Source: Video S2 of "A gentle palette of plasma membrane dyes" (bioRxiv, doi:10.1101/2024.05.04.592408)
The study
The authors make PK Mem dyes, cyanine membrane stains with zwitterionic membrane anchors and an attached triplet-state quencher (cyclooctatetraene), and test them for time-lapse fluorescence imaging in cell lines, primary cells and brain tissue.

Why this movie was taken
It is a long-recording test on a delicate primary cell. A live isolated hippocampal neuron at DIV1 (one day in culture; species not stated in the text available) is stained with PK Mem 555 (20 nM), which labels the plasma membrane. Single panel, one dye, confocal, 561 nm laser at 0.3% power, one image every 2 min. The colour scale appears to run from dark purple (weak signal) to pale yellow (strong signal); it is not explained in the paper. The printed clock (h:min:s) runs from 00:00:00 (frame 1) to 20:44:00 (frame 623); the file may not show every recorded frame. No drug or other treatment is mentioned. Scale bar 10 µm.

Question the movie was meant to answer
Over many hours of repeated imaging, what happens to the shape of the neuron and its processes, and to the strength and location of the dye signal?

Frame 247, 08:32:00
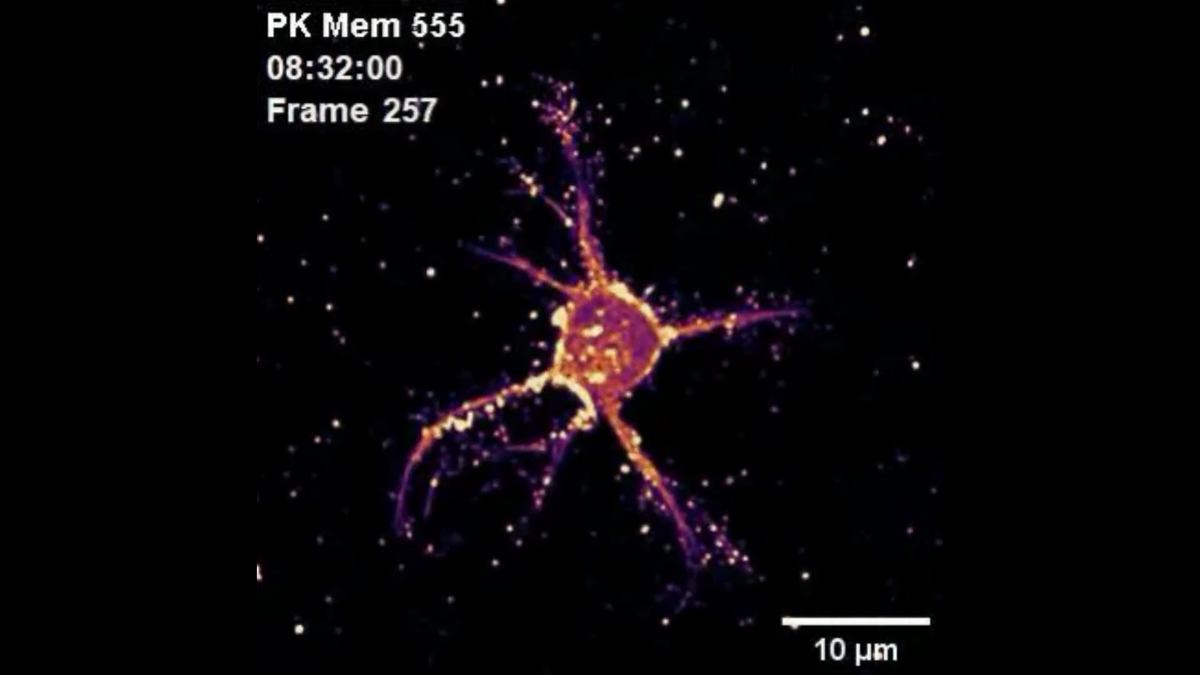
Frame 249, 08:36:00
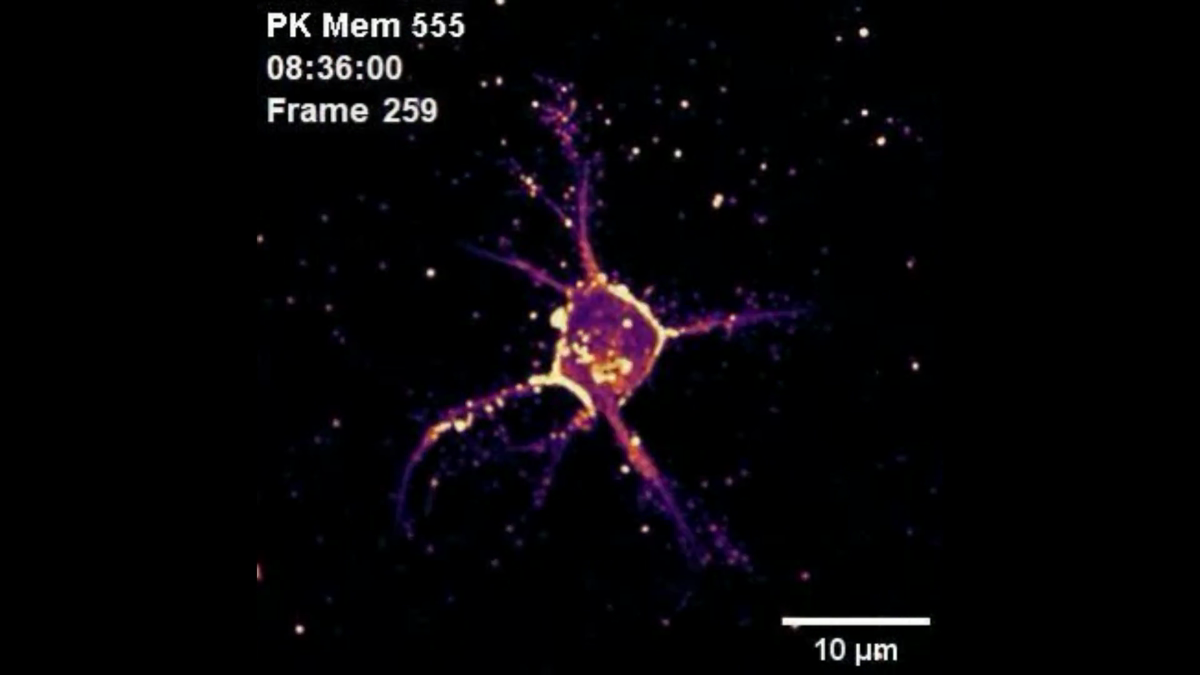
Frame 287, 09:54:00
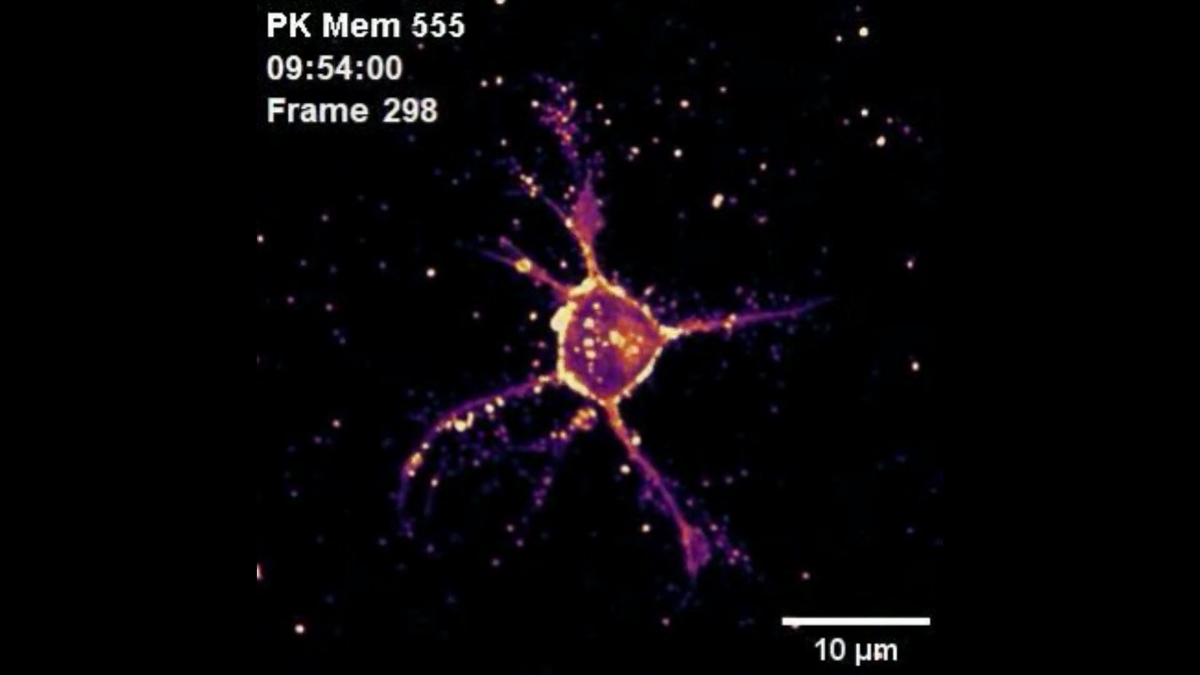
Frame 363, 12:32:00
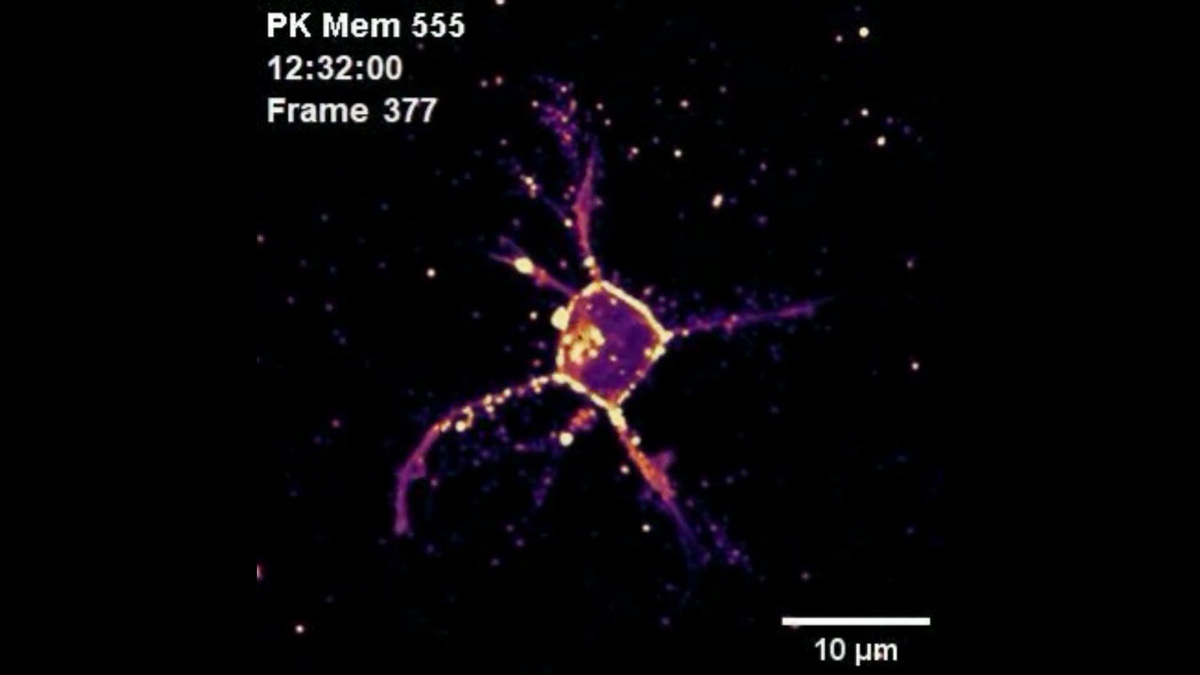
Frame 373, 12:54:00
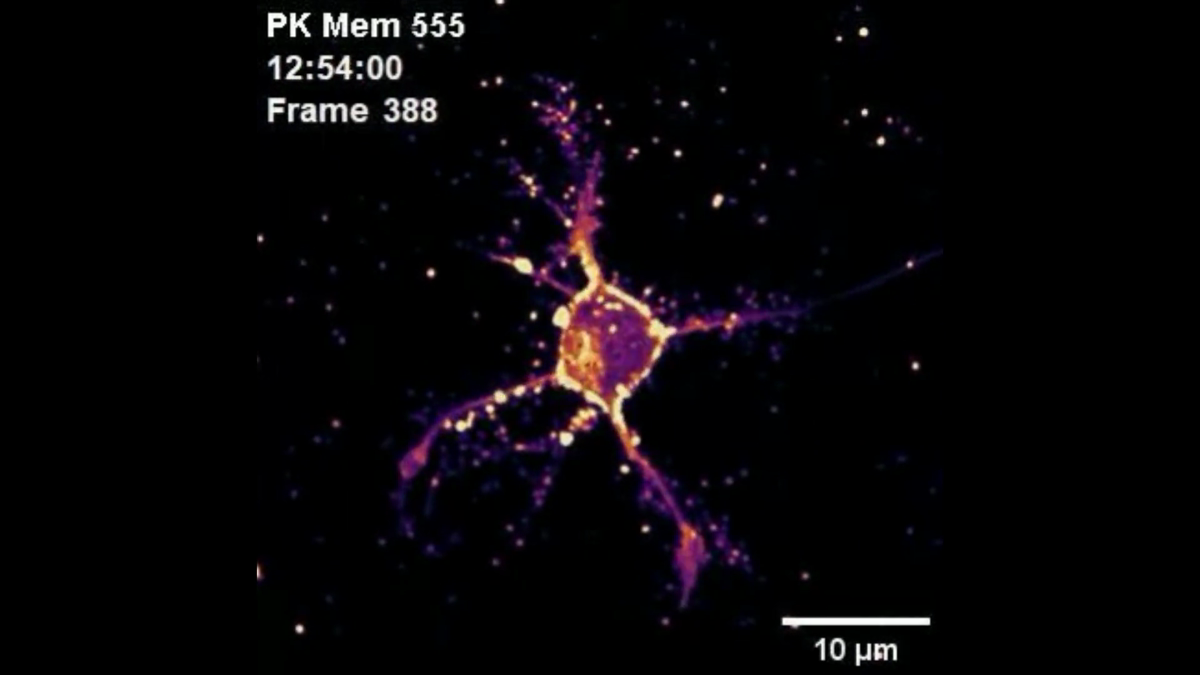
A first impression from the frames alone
The internal membrane cluster makes about a full one-way turn, starting when the soma changes shape and lets go of a neurite. Seen: from about 2:50 to 8:18 the puncta lie mostly toward the lower-left neurite. They then face, in order, the lower neurites (8:36), the right neurite (9:28 to 10:38), the upper neurite (11:14), the upper-left one (11:50 to 12:24), the lower-left side (12:32 to 13:00) and the lower-right base side (13:48). A smooth dark area stays roughly opposite. The turn begins within minutes of three other changes: the soma becomes angular, its rim brightens, and it parts from the short neurite (8:28 to 8:40). Known: nuclei can rotate in cultured and migrating cells through dynein- or actin-linked forces, and endolysosomes gather near the centrosome. Inference: losing an anchor on one side may have unbalanced the forces on nucleus and centrosome and set off a slow turn of about 70 to 80 degrees per hour. The focus jump at the same time makes the onset less certain than the turn itself.

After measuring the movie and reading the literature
A young neuron's inner membranes circle its nucleus
In the one young cultured nerve cell filmed, a cluster of internal membrane vesicles made one nearly full counter-clockwise lap around the cell body in about five hours and then stopped, but its apparent trigger coincides with the microscope changing focus.

Over its first days in culture a hippocampal neuron carries several similar neurites, and the position of its centrosome and Golgi is debated as a sign of which will win. This movie follows one such neuron for 20.7 h. No organelle or nuclear marker, z-stack or second neuron is available, so what follows is one turn in one cell, and its cause is untested.

The movement is seen. From about 8.5 h the bright internal puncta and the haze around them sweep counter-clockwise past the lower, right, upper, upper-left and lower-left sides, ending near the lower left and bottom by 13.8 h. Between frames 249 and 385 the intensity angle rises 319-337 degrees at 54-66 degrees per hour. Polar registration, checked on synthetic rotations, agrees on direction and rate (50-55 degrees per hour) but integrates to 229-253 degrees. The smoothed angle never reverses by more than 25 degrees during the climb. A dark, probably nuclear, area stays opposite, though both measures share an image. Rim corners, neurites and glass spots do not rotate.

The proposed start is weaker. Spots on the glass lose more than half their brightness between frames 247 and 252, the field shifts 1-2 pixels, and the measured neurites dim: focus left the base of the cell. The outline becomes smaller and more compact and the short neurite fades in these minutes. The rim brightens one to two frames before the glass spots dim, and the edge beside the short neurite straightens, so a real change may be mixed in; but a gap there was already visible and a faint strand remains later. The turn may have begun earlier, since a slow drift in the same direction occurred at 2-5 h.

Some results go against a simple reading. Focus and angle changes correlate weakly (-0.31), the small reversal after frame 399 coincides with a focus excursion, a shuffle test was uninformative, and no single punctum could be followed round. Sampling a tilted cluster remains unlikely, because focus wanders both ways while the angle climbs. Whether the nucleus spins, is carried round or is pushed aside cannot be told. Cluster identity is inferred from a different neuron. None of four neurite bases followed the facing direction.

The passages of the paper read use the movie only to show long imaging. Nuclear rotation is known in migrating granule neurons, and centrosome position is discussed at this stage. What remains new is one near-full circuit in one stationary neuron, found in a search of open papers only.

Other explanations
1) Tilted or helical cluster sampled at changing heights: about 0.08. For: the focus proxy varies 36-75 during the turn; its smoothed changes correlate with angle changes at -0.31; the roughly 30 deg reversal after frame 399 coincides with the focus excursion at about frames 409-427, so some small angle changes may be focal. Against: a near-full sweep would need a one-way height scan, but focus wanders up and down while the angle climbs. Deciding test (z-stack) not possible. 2) Dispersal and re-formation at successive sites: about 0.05. Against: intermediate positions and polar correlation. For: single puncta move too fast to follow at 2 min, so no single organelle was tracked round. 3) Turn already under way and only revealed by the focus shift (timing only, compatible with the main explanation): about 0.35. For: same-direction drift from about 120 to 200 deg between 1.7 and 5 h; the earlier plane lay near the cell base. Against: no clear net drift at 5-8 h; the fastest rate, 175 deg/h at 8.5-9 h, spans the shift, which could also inflate it. 4) Whole-cell or field rotation: rejected; neurites, rim corners and glass spots stay in place. 5) Light or mechanical stress (jolt) starting it: about 0.2, untested.

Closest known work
Nearest opened: PMC11310688 (passages read), time-lapse of mouse cerebellar granule cells; nuclear rotation over 10 deg was counted and is reduced without Nesprin-2; it cites Wu et al. 2018 (not opened) for kinesin-1-driven nuclear rotation. Same: turning of the nuclear region in cultured postmitotic neurons. Different: migrating granule cells and nuclear rotation proper; here a stationary multipolar neuron and a membrane cluster, nuclear spin unseen. PMC3728923 (passages read): review of centrosome position in stage 2-3 hippocampal neurons; same stage, no full circuit in the passages read. PMC4338060: search opening only, not opened. De Boni's work on nuclear rotation in cultured neurons is recalled, not found, an untested lead. Left as new: one near-full, one-way circuit of the perinuclear membrane cluster in one stationary hippocampal neuron.

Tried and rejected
Trigger by neurite release: not separable from the focus shift. Neurite response to facing cluster: 0 of 4 bases correlate. Neurite brightness oscillations after frame 260: correlate with the focus proxy (r 0.40-0.64), treated as at least partly focal. Block-shuffle test of net winding: uninformative, 62% of shuffles reach 300 deg, so it does not support the turn. Block bootstrap of angular increments outside the turn: maximum 183 deg (after) and 161 deg (before) against about 320 deg seen; the before set has a mean of +25 deg. Polar registration integrates to 229-253 deg, short of the centroid value. Two scripts failed and were rewritten. Bright puncta are saturated, so amplitudes were not interpreted.

